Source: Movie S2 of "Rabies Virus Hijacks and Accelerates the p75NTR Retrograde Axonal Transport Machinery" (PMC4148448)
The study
The authors grow dorsal root ganglion explants from E12.5–13.5 mouse embryos (ICR strain) in microfluidic chambers. Cell bodies sit in a proximal compartment and axons grow through narrow grooves into a distal one. Fluorescent particles are added only to the distal axon side and filmed in the grooves, to compare how virus and NGF behave in axons.

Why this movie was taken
It shows NGF, the natural ligand used for comparison with the virus. After two hours without serum and trophic factors, NGF bound to quantum dots (605 nm) was added to the distal compartment, 1–2 h before imaging. Bright spots are quantum-dot signal; the axons themselves are not labelled. A groove typically holds 2–5 axons. The orange-yellow colour scale is not explained, and the side of the frame facing the cell bodies is not stated. Single panel, spinning disc confocal, 60× lens, one frame every 2 s; printed clock (min:s) 00:00 to 06:38. No scale bar visible.

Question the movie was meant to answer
What do NGF particles do inside the axons over time: do they move, and if so in which direction and how steadily?

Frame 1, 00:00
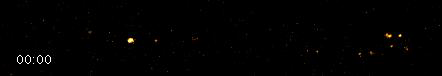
Sensory neurons of the dorsal root ganglion depend on NGF released by their distant targets, so their axons must carry the survival signal back to the cell body. From other work, NGF binds TrkA and p75NTR at the axon tip, is endocytosed with its receptor, and travels in signalling endosomes that dynein pulls along microtubules toward the soma. Kinesins can pull the other way, so pauses and reversals are possible. Here only the distal axons received quantum-dot NGF, after two hours without serum and trophic factors, which probably left receptors free to bind it. NGF carried inside axons within the groove should therefore mostly be heading for the cell bodies, and the movie tests how steadily it does so.

At the start, NGF is already in the groove as separate puncta rather than a continuous coating: one bright isolated spot, a group of several near one end, and dimmer ones between. That fits packaging into discrete carriers, the brighter ones perhaps holding several dots or lying close together. The puncta lie at slightly different levels across the groove, possibly in different unlabelled axons. One frame cannot separate endosomes from NGF stuck to a membrane or the groove, and the faintest specks may be noise. Direction is still unknown.

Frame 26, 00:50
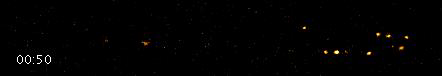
The axons are carrying NGF predominantly one way, away from the end where puncta cluster. The bright isolated spot resolves into two puncta that leave one after the other, about 8 s apart, and both are gone from that stretch by 00:18. This supports two carriers lying close together, although fission is possible. Another carrier starts beside the cluster and covers more than a quarter of the imaged groove by 00:34, with a pause around 00:12–00:16. Such long, directed runs exceed diffusion and fit endosomes pulled by a microtubule motor, probably dynein, so the cluster end is likely distal and the travel retrograde. The groove's orientation remains an inference.

Not every carrier is running. Most clustered puncta shift only slightly, and one beside them merely creeps while others pass through the groove. These may be endosomes with few engaged motors or tethered to the cytoskeleton, or NGF stuck at the surface. One dim carrier goes the other way, moving about 3% of the groove toward the cluster end by 00:08 before turning back: a short reversal, as if kinesin briefly won. More puncta occupy the cluster end by 00:50, suggesting continued supply from the axon tips.

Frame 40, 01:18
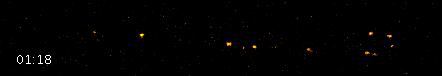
The axons keep moving NGF away from the cluster end, now as a loose file of carriers. Several puncta that sat beside the cluster at 00:50 spread into mid-groove by 01:18, at a similar level across the groove, so they may share an axon. Their pace is uneven: the leading one advances quickly until about 01:04, slows almost to a halt until 01:14, then moves on. Ahead of them, two dimmer carriers run through the presumed proximal half between 00:50 and 01:08. Each carrier progresses at its own speed, arguing against bulk flow or stage drift and for motors that engage and stall carrier by carrier, probably dynein meeting obstacles or briefly opposed by kinesin.

Of the upper cluster puncta, the brightest holds its place and may be tethered or stuck outside, while the one ahead creeps forward by about 2% of the groove, so it is not simply glued down. Another nearby carrier advances, then slows and dims by 01:04; quantum-dot blinking or focus could explain that without NGF loss. Further puncta emerge from the cluster end, supporting continued supply. I cannot trace where the bright punctum beyond mid-groove at 01:18 came from. No sustained reverse run is evident.

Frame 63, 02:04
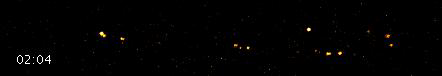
The axons continue to move NGF away from the cluster end, by stop-and-go transport. Two carriers low in the cluster leave as a pair, run until about 01:40 and slow by 01:48. Afterwards one appears to run on while the other stays put, although a newcomer arriving from the cluster makes identities less certain by 02:04. Close travel suggests a shared axon, and their separation suggests independent motor control.

The bright punctum beyond mid-groove creeps and dims until 01:40, then probably resumes its run, since a dim punctum appears well ahead by 01:48. Near the far end, another carrier stops between 01:56 and 02:04, where a second punctum now lies against it; catching up is likelier than fission, but fusion cannot be judged. These pauses fit dynein stalling or detaching, or opposition by kinesin.

Two puncta at the cluster hold position throughout, strengthening the case for tethered or external NGF. Small backward shifts are possible, but no sustained reverse run is clear.

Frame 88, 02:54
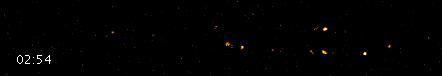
The axons clear most of the NGF that had paused toward the presumed cell-body end, again by retrograde-like travel. The closely apposed puncta there probably separate by 02:12, one advancing while the other barely moves, which favours two neighbouring carriers over fusion. The remaining carriers then advance and leave by 02:38.

One carrier starts out of the mid-groove group and covers about a quarter of the imaged groove by 02:28 at a fairly even pace, as expected of processive dynein, while a neighbour stays almost in place. At the cluster, the bright upper punctum that had stood still until 02:28 sets off in two lengthening steps by 02:32 and is then lost. NGF parked there could therefore still be transported and was not permanently stuck, unless a newcomer had taken its place.

The first sustained reverse movement also appears. From about 02:18 a dim carrier moves steadily from mid-groove back toward the cluster, covering at least 4% of the groove by 02:30. It pauses and then meets another dim punctum, and one of the two continues back by 02:52. Neighbours hold still and another carrier runs the opposite way at 02:36–02:38, so drift is excluded. A slow, probably kinesin-driven run fits. New puncta appear farther along by 02:46; I cannot trace their origins.

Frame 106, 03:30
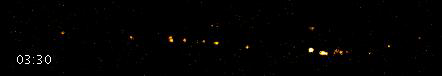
The axons now bring in NGF faster than it clears the cluster. From about 03:06, several carriers advance along the lower level from the presumed distal side and converge by 03:24 on the spot where a punctum has lingered. They merge into one bright patch, then partly separate again by 03:30. The brightening therefore probably comes from crowding rather than from one endosome gaining NGF. A local obstacle, or a stalled carrier on shared microtubules, could cause such a traffic jam, although separate axons may overlap there.

An upper carrier creeps away from the cluster until 03:12, then speeds up and probably crosses to mid-groove by 03:24, as if more dynein had engaged or a tether had let go. In mid-groove, two carriers run to a common region between 03:00 and 03:12 and pause there until about 03:18; a new file stretches through that region by 03:30.

One distal punctum never moves, so it is probably tethered or outside the axon. A few puncta shift slightly backward, but I see no sustained reverse run.

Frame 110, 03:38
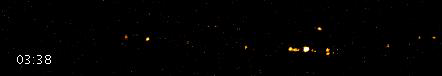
The axons begin to clear the NGF crowd near the distal end, mainly by slow advance in the presumed retrograde direction. The low-level carriers bunch again around 03:34–03:36, and by 03:38 some NGF lies ahead of a bright spot that has nearly halted, with a few puncta trailing. This partial release suggests a temporary hold-up rather than a permanent block, with motors probably re-engaging at different times. Individual identities are lost within the crowd.

In mid-groove, two nearly overlapping carriers separate and run on, slowing by 03:36 behind one that stays almost fixed until it perhaps edges forward at 03:38. Two isolated puncta, one mid-groove and one distal, scarcely move while others travel.

The upper NGF signal appears to shift back toward the cluster end after 03:34, another candidate for a reversal. Kinesin could briefly be winning, but faint neighbours there make blinking between separate carriers an equally good explanation.

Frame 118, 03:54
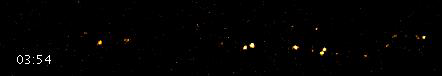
The axons break up the distal NGF jam, but the released carriers bunch again farther along. After 03:38 the leading NGF runs ahead and the bright, nearly halted patch resolves into at least two carriers. One of these advances steadily in the presumed retrograde direction, while the other barely moves until about 03:48 and then creeps forward. The patch was therefore crowded endosomes, and each probably re-engaged dynein on its own.

The runners converge by 03:48 on the mid-groove spot where a punctum had lingered, and two remain almost stopped there at 03:52–03:54. A dimmer punctum now ahead may have passed through. Renewed stalling at this place hints at a local obstacle or a blocking stationary carrier.

At the upper level, one punctum stays while another moves off from 03:46 before being lost. Neighbouring carriers therefore become a likelier explanation than reversal for the earlier backward shift. The distal stationary punctum and low pair still hold, and a newcomer follows from the distal end. I see no sustained reverse run.

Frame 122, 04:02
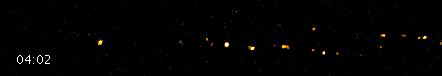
The axons again carry most NGF in the presumed retrograde direction, but one mid-groove carrier gives a clear example of a short reversal. At the hold-up there, the brightest punctum probably overtakes its neighbour by 03:56, waits, then jumps ahead by 04:00 and stops. The neighbour, or whichever carrier was left there, shifts steadily back toward the distal end from 03:56 to 04:02, with a dimmer punctum behaving similarly. Opposite motion side by side rules out drift and fits kinesin briefly outpulling dynein, although recoil of a strained microtubule or membrane is possible. If the overtaking is real, the hold-up is not a full block.

The low pair separates: one member runs ahead and bunches with another carrier by 04:00, while the other scarcely moves, so they were not permanently tethered together. Upper-level carriers near the distal end advance, and as one draws alongside, the lower distal punctum that had held its place since the start edges forward by a little under 2% of the groove, step by step from 03:56. It was therefore probably a paused or loosely held carrier rather than NGF stuck fast. New NGF enters behind.

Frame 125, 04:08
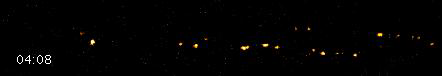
The axons return to mainly presumed retrograde NGF transport, and the reversal suspected earlier proves brief. The brightest mid-groove carrier stays paused until 04:04, then runs ahead, covering more ground between 04:06 and 04:08 than in the step before, as if dynein had re-engaged. The carrier behind it, probably the one that had shifted back, halts, steps forward by 04:06 and stops again, now with a dimmer punctum just behind it. It may have overtaken this neighbour, but flickering quantum dots could give the same impression.

The elongated NGF patch that follows separates into two puncta by 04:04, and both advance, supporting bunched carriers rather than one endosome. Several carriers move between 04:04 and 04:06, but two low-level puncta and one small mid-groove punctum hold almost still, which rules out drift and again indicates control at each carrier. The presumed proximal carrier creeps forward; the dim punctum ahead of it at 04:08 cannot be traced.

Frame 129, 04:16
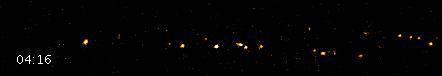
The axons pass NGF through the mid-groove hold-up in the presumed retrograde direction, and one carrier now clearly gets by a stalled one. The bright double punctum separates: one member runs ahead quickly until about 04:14 and then stops, perhaps slipping back slightly, while the other stays put. The next carrier advances, merges with this stalled punctum at 04:14 and emerges ahead by 04:16. It keeps to a slightly different level throughout, so it probably uses another microtubule or a neighbouring axon. This strengthens the view that the hold-up belongs to individual carriers rather than blocking the axon.

A low-level punctum near the cluster creeps back toward the distal end from 04:10 to 04:16 while its neighbours hold still. That excludes drift and fits a slow reversal by kinesin, although passive movement of a tethered endosome is possible.

The most proximal bright carrier edges forward again after 04:12. The bright upper distal carrier advances slightly, then disappears from its place by 04:16; a dim punctum farther along may be it.

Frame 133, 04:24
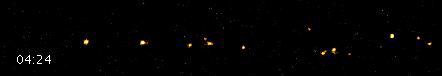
The axons keep moving NGF in the presumed retrograde direction, and carriers again slip past the one stalled at mid-groove. The stalled carrier holds position throughout, while the one behind merges with it at 04:20; a dim punctum ahead at 04:22 is probably that follower, so the obstruction again looks partial. The elongated NGF patch ahead advances at each step, slowing as it nears a small stationary punctum. Farther along, one carrier runs quickly until 04:20 and then stops dead, while the carrier in front continues to 04:24, consistent with motors engaging separately on each endosome.

The most proximal bright carrier slips slightly back toward the distal end by 04:18, lingers, then returns by 04:24. Stationary neighbours exclude drift, so brief kinesin opposition or movement on a slack tether is likely.

Near the distal end, an upper carrier catches the one ahead by 04:24, so the brighter spot there reflects overlap and does not demonstrate fusion. A low punctum advances in two short steps with pauses.

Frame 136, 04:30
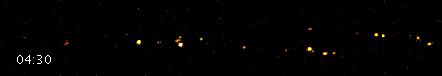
The axons again drive NGF in the presumed retrograde direction, and several carriers pass or leave stalled neighbours. The most proximal carrier, which had slipped back and returned, now runs on with longer steps until 04:30, so its hesitation was temporary, as if dynein had regained control. The next carrier halts after 04:26. Behind it, one carrier slows and perhaps recoils slightly, while another runs up beside it by 04:30 at a slightly different level.

In the low distal group, a bright carrier draws level with a near-stationary one at 04:26, leaves it behind and probably passes a second, dim punctum by 04:30. A separate microtubule or neighbouring axon would allow this; the dim punctum farther ahead cannot be traced securely.

The merged upper distal spot advances as one, then resolves into two puncta by 04:30, supporting overlapping carriers rather than fusion, although fission remains possible. The two most distal puncta and a small mid-groove one stay put, excluding drift.

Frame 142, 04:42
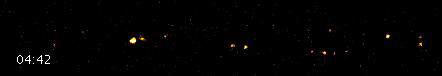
The axons keep carrying NGF in the presumed retrograde direction, with long runs past stalled carriers. In mid-groove, the bright carrier that had paused runs up to the halted one ahead by 04:34, then both NGF signals overlap. By 04:36 a dimmer carrier emerges ahead at a slightly different level and runs on, slowing by 04:42. The patch left behind stays brighter, so it probably now holds the bright arrival beside the stalled carrier.

The bright low carrier leaves its near-stationary neighbours and crosses to mid-groove, accelerating after 04:38. It probably passes the small stationary punctum by 04:42, although that punctum could have been released as the runner arrived. Continuous stepping fits well-engaged dynein.

The upper distal pair edges forward until 04:38, but by 04:40 two puncta lie behind its place. Joint reversal by kinesin is possible, but blinking or replacement by newcomers is equally plausible. One of the most distal puncta, previously still, now creeps forward, so it was only paused or loosely tethered.

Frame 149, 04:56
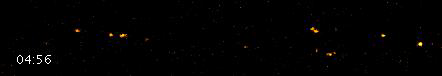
The axons keep pulling NGF in the presumed retrograde direction in bursts. The crowded mid-groove patch breaks up: its leading carrier runs ahead until 04:46, pauses, makes a longer run by 04:52, pauses again and moves on by 04:56. What it leaves behind looks double at 04:48 and stays almost still until one punctum emerges ahead at 04:56. This again shows bunched carriers, each probably re-engaging dynein separately.

Another carrier advances without an obvious stop from beside the small stationary mid-groove punctum, which dims but never moves. That supports passing rather than release, although identities could have been exchanged there.

Low distal puncta hold roughly in place until 04:52, then at least two shift slightly back by 04:54–04:56. The most distal punctum stays put, excluding drift; a shared shift favours local axon movement over independent kinesin pulls. The upper pair advances by 04:46, then closes up without clear net progress. The dimmer of the two most distal puncta disappears, possibly by blinking.

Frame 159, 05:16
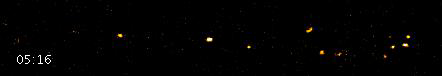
The axons restart NGF that had paused near the distal end. The most distal bright carrier, which came in from the distal end around 04:02, had been waiting at its present place since about 04:42. After 05:02 it moves off in the presumed retrograde direction, covering about 3% of the groove in 10 s, with newcomers behind it and another above. By 05:12 this NGF forms a short file; one punctum then advances farther ahead while those behind bunch together. A paused endosome that re-engages dynein fits better than NGF tethered or stuck outside the axon.

At the presumed proximal end, the two leading carriers run on by 05:00. The first is then lost and the second pauses before being lost by 05:06, through exit or blinking, while NGF behind them stays put. The small mid-groove punctum slips slightly back by 05:06 and then holds, possibly elastic recoil or brief kinesin pulling. The upper pair closes up with little progress. A very bright punctum appears in mid-groove by 05:16; a fast run is possible, but its origin cannot be traced.

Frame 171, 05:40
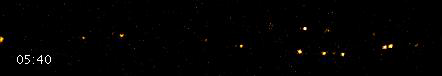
The axons carry NGF on in the presumed retrograde direction, and two runners probably get past parked carriers. The very bright mid-groove carrier runs in uneven steps until 05:32, when it draws up behind the stationary carrier. By 05:40 a dim punctum lies well ahead and only one bright spot remains at the parking place; passing is likeliest, but the parked endosome could have left instead. Another carrier leaves the low distal group after 05:24, quickly reaches the small stationary mid-groove punctum and probably continues as a dim spot beyond it. Dynein thus seems to stay engaged on some endosomes while others stall on nearby tracks.

Followers refill the low group, overlapping at 05:32 before one emerges ahead. The two distal bright carriers first close up, then advance together after 05:32, reinforcing that NGF there was paused rather than stuck. The upper pair splits: one member sets off in the retrograde direction at 05:18–05:22 and is then lost, while the other stays in place. These two had kept close company for half a minute, yet they restart separately, again pointing to motor control at each carrier.

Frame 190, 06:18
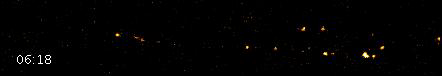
The axons send more NGF in the presumed retrograde direction, but one carrier near the distal end creeps steadily the other way. A bright punctum in the low group moves back toward the distal end from about 05:44 to 06:16, by roughly 2% of the groove. A follower running the usual way meets it by 06:10 and is itself pushed or pulled back a little, and by 06:18 a larger bright patch lies behind the first punctum's former place, with another punctum behind that. Nothing appears just ahead, so backward movement into the follower is likelier than forward release. The pace is far slower than the runs; kinesin opposing dynein could produce it, as could retraction of a tether or of that stretch of axon.

The dim carrier ahead of the parked one runs on and can be followed into the presumed proximal end by 05:52, where it lingers before disappearing. A low-level runner from the distal group reaches the small mid-groove punctum by 06:00 and probably passes it by 06:02. Of the two distal bright carriers, which overlap at 05:46, one apparently moves off by 05:52 while the other stays put to 06:18.

The small mid-groove punctum also slips slightly back between 06:00 and 06:12. Two upper puncta hold almost still, excluding drift. The parked proximal carrier stays until 06:12; by 06:18 it has probably edged forward, or been overtaken.

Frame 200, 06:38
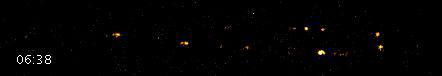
The axons finish as they began, pulling NGF mainly in the presumed retrograde direction, in runs broken by stalls. The crowded distal patch advances slowly until 06:28, then runs faster and meets the parked low carrier by 06:38, so the NGF that had crept backward there is probably moving the usual way again. A newcomer from the distal end advances at every step, speeding up until it draws just past the nearly stationary distal carrier at a separate level, which fits another microtubule or axon.

In mid-groove, a carrier becomes visible just beyond the small stationary punctum at 06:30, brightens and runs past the midpoint. It may have left that place or passed it while dim, but its source cannot be traced. At the presumed proximal end, a follower closes on the parked carrier by 06:24 and they stay overlapped. The upper puncta hold still, excluding drift.

Over the whole movie, discrete NGF carriers, probably dynein-driven endosomes, travelled strongly one way but unevenly. Reverse movements were real but few, short and mostly slow. The groove's orientation and the motors' identity remain inferred.

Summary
Sensory neurons must carry NGF from axon tip to cell body. From other work, NGF is endocytosed with its receptors, and dynein hauls the endosomes along microtubules (PMC6282995). Here NGF sits in discrete puncta from 00:00, consistent with such endosomes, although no membrane, receptor or motor is labelled. The axons send most mobile carriers away from the end where new NGF keeps appearing, probably the distal side. Long runs are clear by 00:34, and a loose file reaches mid-groove by 01:18. Individual carriers run, stall and restart on their own schedules, which argues against flow or drift. A bright distal punctum that had stood still from the start departs at 02:30, while a dim carrier moves slowly the opposite way between 02:18 and 02:52. NGF crowds near the distal end around 03:24–03:36, then disperses by 03:54 as carriers leave separately. Others bunch in mid-groove, where followers pass a stalled carrier around 04:16–04:24. At 06:38 NGF is still distributed along the groove, with stalled and moving carriers side by side.

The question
NGF particles move, mainly in one direction but unsteadily: runs alternate with pauses, bunching and occasional backward movement. Among traced segments that shifted at least about 5% of the imaged groove, roughly fifty went away from the supply end and about one went toward it. The runs at 00:08–00:34, 02:12–02:28 and 04:30–04:42 show the bias; the crowding at 03:24–03:54 and the parked carriers show the unsteadiness. Reversals do occur. The longest is the dim carrier after 02:18; others are at 00:00–00:08, 03:56–04:02, 04:10–04:16 and a slow creep at 05:44–06:16. This agrees with earlier DRG work, where NGF given to axon tips moved stop-and-go and a few vesicles travelled anterogradely (PMC4735336).

The movie answers clearly that NGF moves with a strong directional bias, but only partly which way, because retrograde travel is inferred from the supply of new puncta. The study's companion movie of NGF with rabies virus, described as showing transport toward the cell body, has NGF running toward the same side of the frame, which supports the inference if both share an orientation. Blinking, crossings and the missing scale bar limit tracking and speeds.

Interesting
First, carriers repeatedly slow or gather at the same low distal stretch (03:30, 04:56, 06:38) and near a small mid-groove punctum, present from about 01:40 to the end. Local microtubule ends, which make synaptic vesicle precursors pause in other axons (PMC7873188), organelles or narrow segments could hinder them. I am confident of the recurrence, less of the cause. Mapping pauses against labelled microtubules, mitochondria and axon membrane would test this.

Second, carriers probably pass stalled ones, sometimes at a slightly different level (04:16, 04:30, 04:42). Parallel microtubules could keep NGF flowing around a stalled endosome, but neighbouring axons would look alike. I am moderately sure of passing. Sparse membrane labelling and two-colour NGF dots would separate the options.

Third, parked NGF can set off again. The bright distal punctum that left at 02:30 had held its place for two and a half minutes, and a lower neighbour still since the start edged forward from 03:56. Parked endosomes may stay competent for transport and await motor recruitment or untethering. My confidence is moderate, because newcomers that merged at the upper site could have replaced the original. Photoconvertible TrkA, imaged with labelled dynein or its adaptors, would test this.

